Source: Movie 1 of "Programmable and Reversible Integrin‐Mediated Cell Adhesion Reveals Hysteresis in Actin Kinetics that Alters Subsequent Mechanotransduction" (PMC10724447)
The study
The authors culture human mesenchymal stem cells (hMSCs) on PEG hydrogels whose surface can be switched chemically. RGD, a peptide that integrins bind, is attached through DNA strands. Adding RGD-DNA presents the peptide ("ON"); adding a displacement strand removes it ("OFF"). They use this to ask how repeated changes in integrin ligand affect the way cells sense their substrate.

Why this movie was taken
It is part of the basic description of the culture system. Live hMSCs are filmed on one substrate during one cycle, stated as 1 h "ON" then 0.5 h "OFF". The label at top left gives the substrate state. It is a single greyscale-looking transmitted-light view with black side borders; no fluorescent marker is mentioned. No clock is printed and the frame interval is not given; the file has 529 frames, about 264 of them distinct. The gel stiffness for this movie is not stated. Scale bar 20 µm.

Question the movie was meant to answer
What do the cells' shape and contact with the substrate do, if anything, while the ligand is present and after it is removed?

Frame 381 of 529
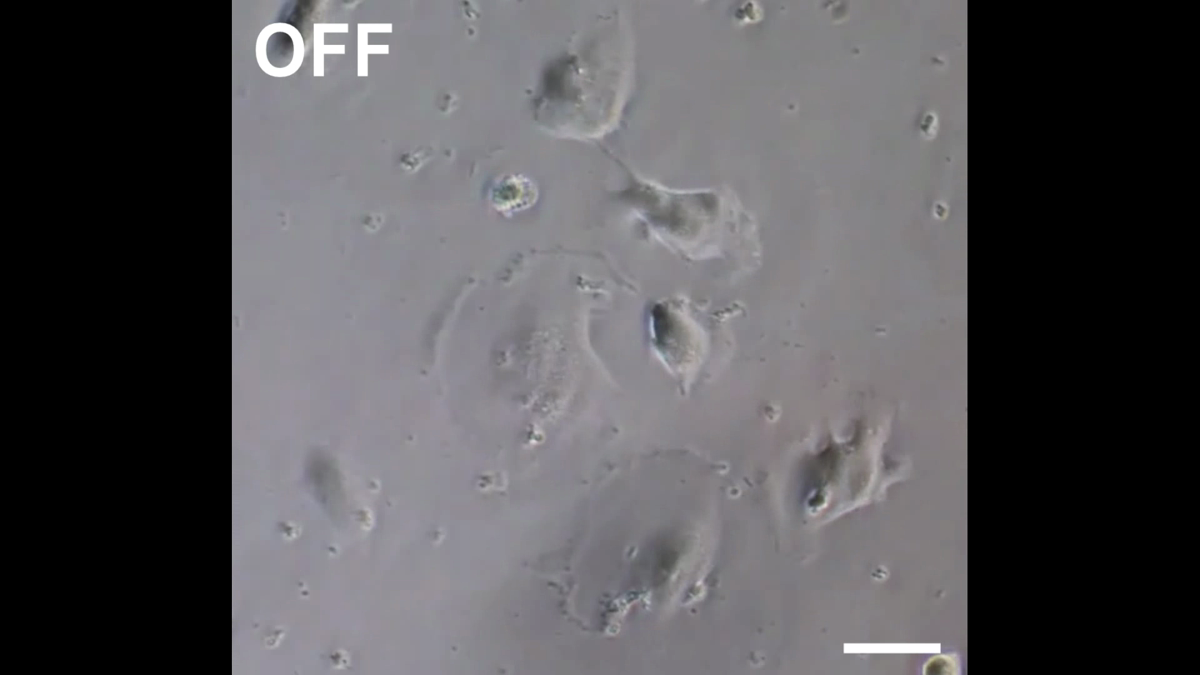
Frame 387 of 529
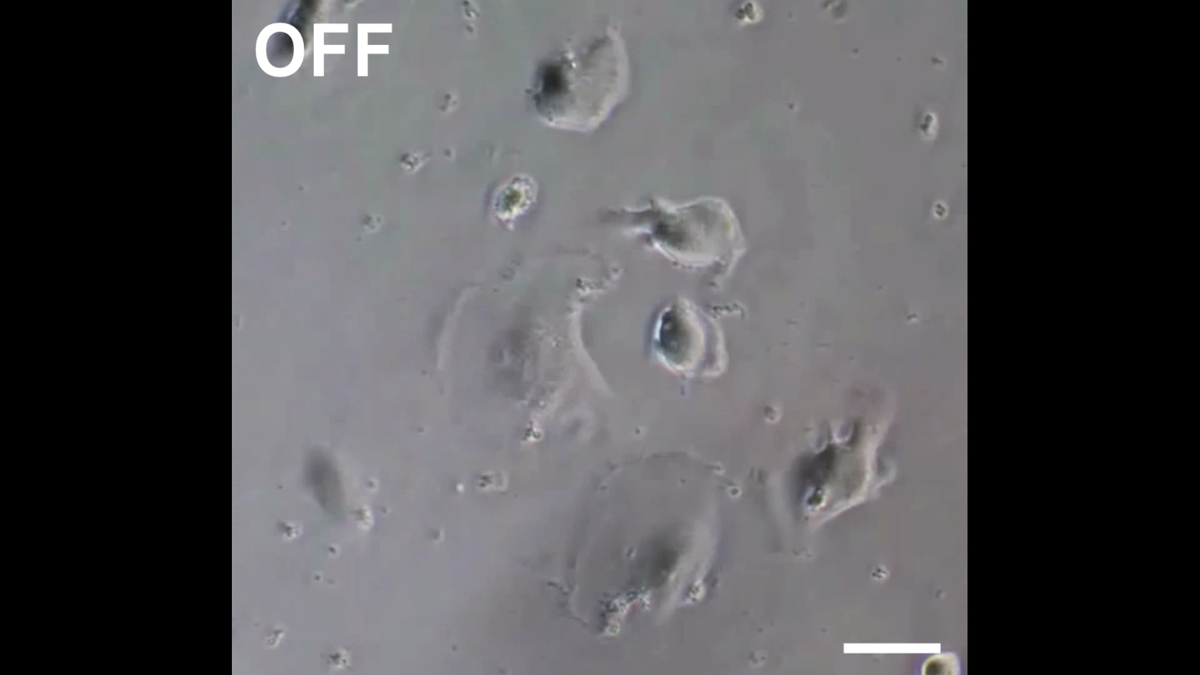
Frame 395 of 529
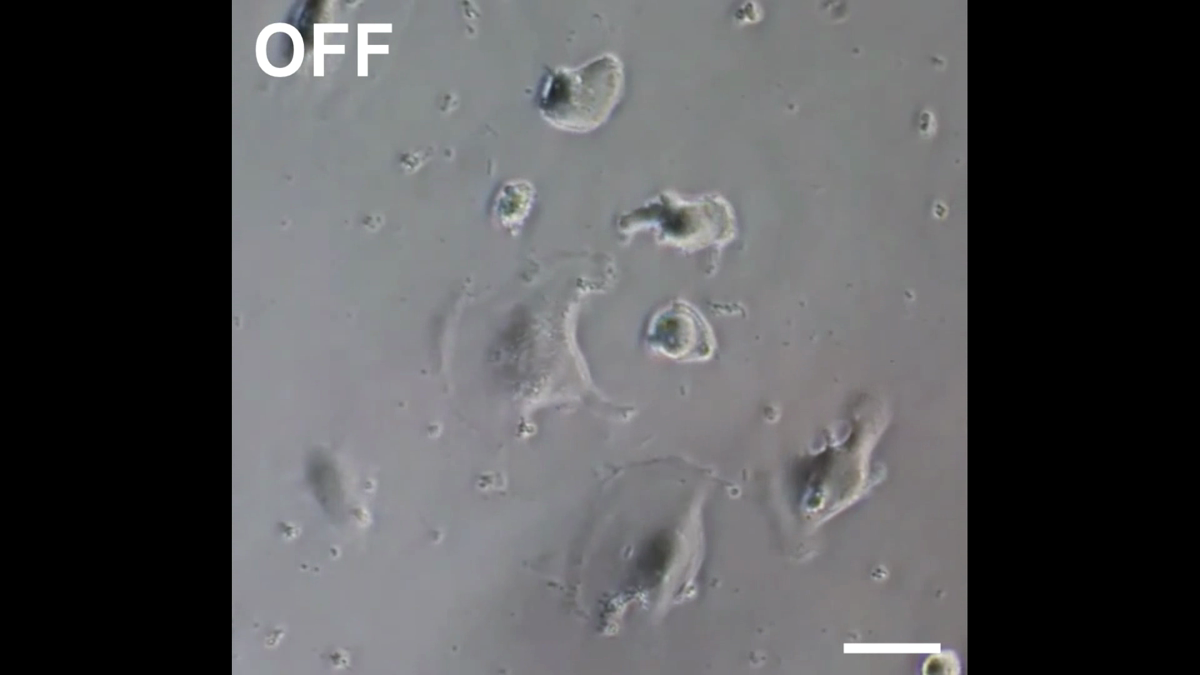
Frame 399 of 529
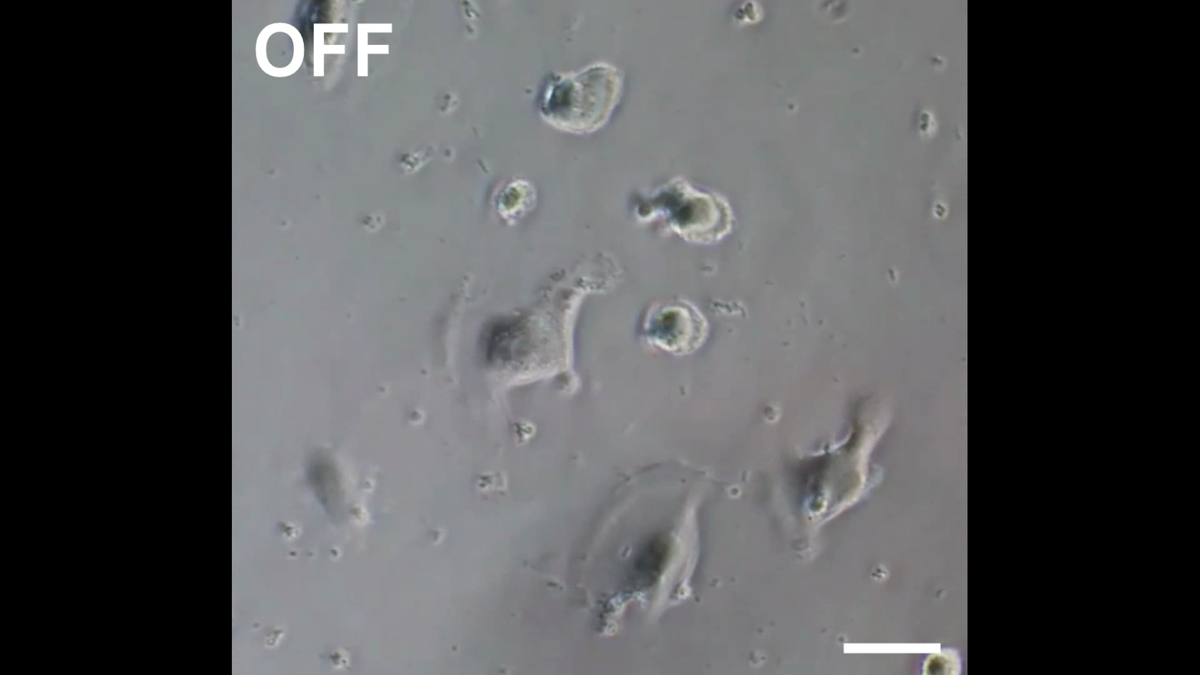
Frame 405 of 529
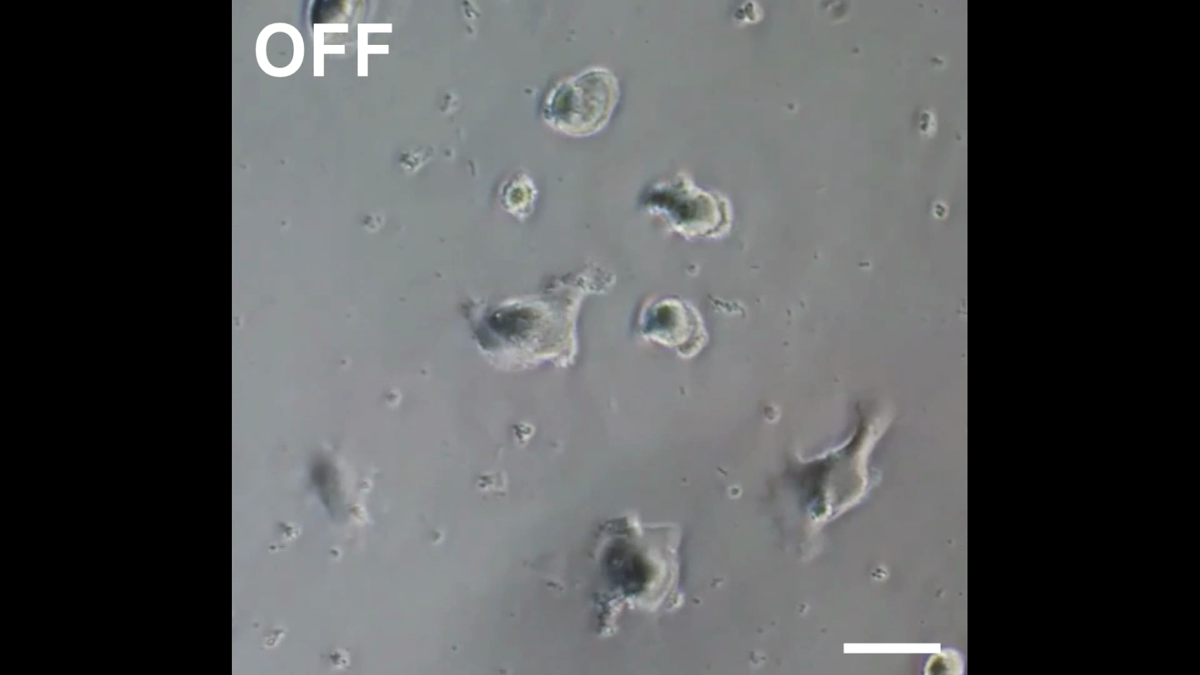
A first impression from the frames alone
The last visible attachments after ligand removal often sit at debris on the gel. Seen: during OFF the lowest cell's sheet stays drawn to a corner beside a small bead that its lamella reached around frames 256-271. That corner lets go in the recoil near 404, while the bead stays put. The cell's other corner stays joined to the granular clump until about 435. The left middle cell's last long corner is at a clump that had drifted in and settled during spreading, and that clump also stays behind. Inference: once DNA-tethered RGD is displaced, the remaining footholds may be particles coated with protein or matrix, which strand displacement cannot remove. The notes treat each contact separately; together they could explain some of the uneven release. The former blebber's arm, with no clear debris at its tip, is a counterexample.

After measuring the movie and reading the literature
Cells let go last near debris, sometimes
When the sticky peptide is taken off the gel, 2 of the 6 stem cells that could be scored let go last at a speck of debris left on the gel, 3 let go last or kept holding where there was none, and what held them was not tested.

The tests that would settle the cause could not be run: there is no stain, no washed or coated-particle gel and no second movie. The tests I could run do not support debris as the rule.

When a spread stem cell loses its ligand it contracts, and where its edge lets go last may show what still holds it. The first reader proposed debris on the gel. Of six cells with a placeable last contact, two let go last at debris left on the gel, three at bare sites or not at all by the end, and one at particles that travel with it.

The named contacts are real. The lowest cell's sheet reaches a small bead during spreading and recoils from it by frame 404, the bead moving at most about 0.2 µm. Its granular clump stays joined to about 437-441. The left middle cell slides off its clump at 405-406, and drags a three-lobed particle about 3 µm, losing it near 400, after which it relaxes most of the way back. Some debris contacts therefore carry load.

Other details disagree. The left clump jumps on release, and the granular clump was already being reshaped in ON. A bare tail outlives the bead corner. Small bare tags remain on the left middle cell after its clump is lost. The right middle cell leaves debris early, and the right cell's bare arm outlasts everything.

Release at six debris contacts was no later than at nine bare ones (p=0.72; within-cell p=0.63). Last contacts do lie nearer debris than chance if the lower left cell counts (P=0.01). Without it, P is 0.11 at 3 µm, and at 2 µm it is 0.27 or 0.023 depending on 0.1 µm of hand placement. A modest effect remains possible.

The molecular cause is untested. Growth medium allows adsorbed protein; the paper finds almost no secreted fibronectin or collagen I. About a tenth of RGD stays after removal, and less is released with cells, so residual RGD is a simpler candidate, also unproven here.

The nearest opened paper describes contractile rounding with slipping adhesions. What remains new is small: late contacts at particles on two cells. The parts of the source paper I checked do not mention it; Figures 2-4 and several supplements were not opened.

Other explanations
(1) Debris coated with serum protein or matrix, which strand displacement cannot remove (original reading): about 12%, untested.
For: growth medium was used for pre-wetting and culture (serum in it is assumed); granular clump held to about 15 min; 2 of 6 last contacts at gel debris.
Against: 3 of 6 last contacts bare; right middle cell leaves both its debris contacts early; release order p=0.72 and 0.63; S12 shows almost no fibronectin or collagen I, though not at debris scale and for other cycle times (T = 6 h).

(2) Mechanical snagging, or debris stuck to the cell: about 15% as main cause, and likely a contributor.
For: clump pulled in during ON; left clump jumps on release; some particles travel with cells.
Against: the small bead barely moves, and the lobed particle partly springs back, so both are coupled to the gel.

(3) Chance coincidence alone: about 11%.
For: for the two cells that let go last at gel debris, 10-29% of the outline lies within 3-4 µm of debris; P=0.11-0.26 at 3-4 µm for those two.
Against: strands to specific particles; P=0.01 if the lower left cell is counted, and P=0.023 if both clump contacts are accepted at 2 µm.

(4) Imaging artefact: under 2%.

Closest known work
Nearest opened: PMC10165398 (passages read), Dynamics of cell rounding during detachment. Same: partial loss of adhesion triggers contractile rounding, retraction fibres remain, adhesions slip. Differs: HeLa with Accutase or EDTA; no debris in the passages read. Left as new: only the association of some late contacts with particles, seen on 2 of 6 scorable cells in one movie.

PMC7465029 (passages read), photocleavable RGD-PEG. Same: ligand removal rounds cells on PEG. Differs: release by rinsing; no corner-by-corner analysis in the passages read.

PMC9652405 (passages read), related DNA-RGD platform. Same: displacement chemistry, 10-20 min switching. Differs: no release morphology in the passages read.

PMC5299216 (not opened; abstract opening in search): bead on a lamellipodium carried rearward by actin; bears on debris pulling in ON only.

Seven searches returned no report of debris anchoring after ligand removal; they match only titles and abstracts in PubMed Central.

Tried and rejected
- Debris as the general site of last contact: not supported by release order (p=0.72, within-cell p=0.63), 3 of 6 bare last contacts, and an arm outlasting all debris contacts. With 15 contacts a modest effect is not excluded.
- The 3-of-6 excess (P=0.01 at 3 µm, 0.05 at 4 µm) favours debris but includes a cell carrying its own particles. Without it P=0.11-0.26 at 3-4 µm; the 2 µm result turns on 0.1 µm of hand placement (P=0.27 or 0.023).
- Bead recoil as a force readout: up to about 1 px, not clearly above the poorest controls (0.3-0.6 px SD); may be a halo change.
- Template tracks of the zigzag particle, left clump and lower right bead lost lock in OFF; judged by eye.
- Drift and label timing were checked. Consecutive frames nearly all differ at 0.3 grey levels, so that threshold did not resolve the stated duplicate frames; release frames are good to a frame or two at best.

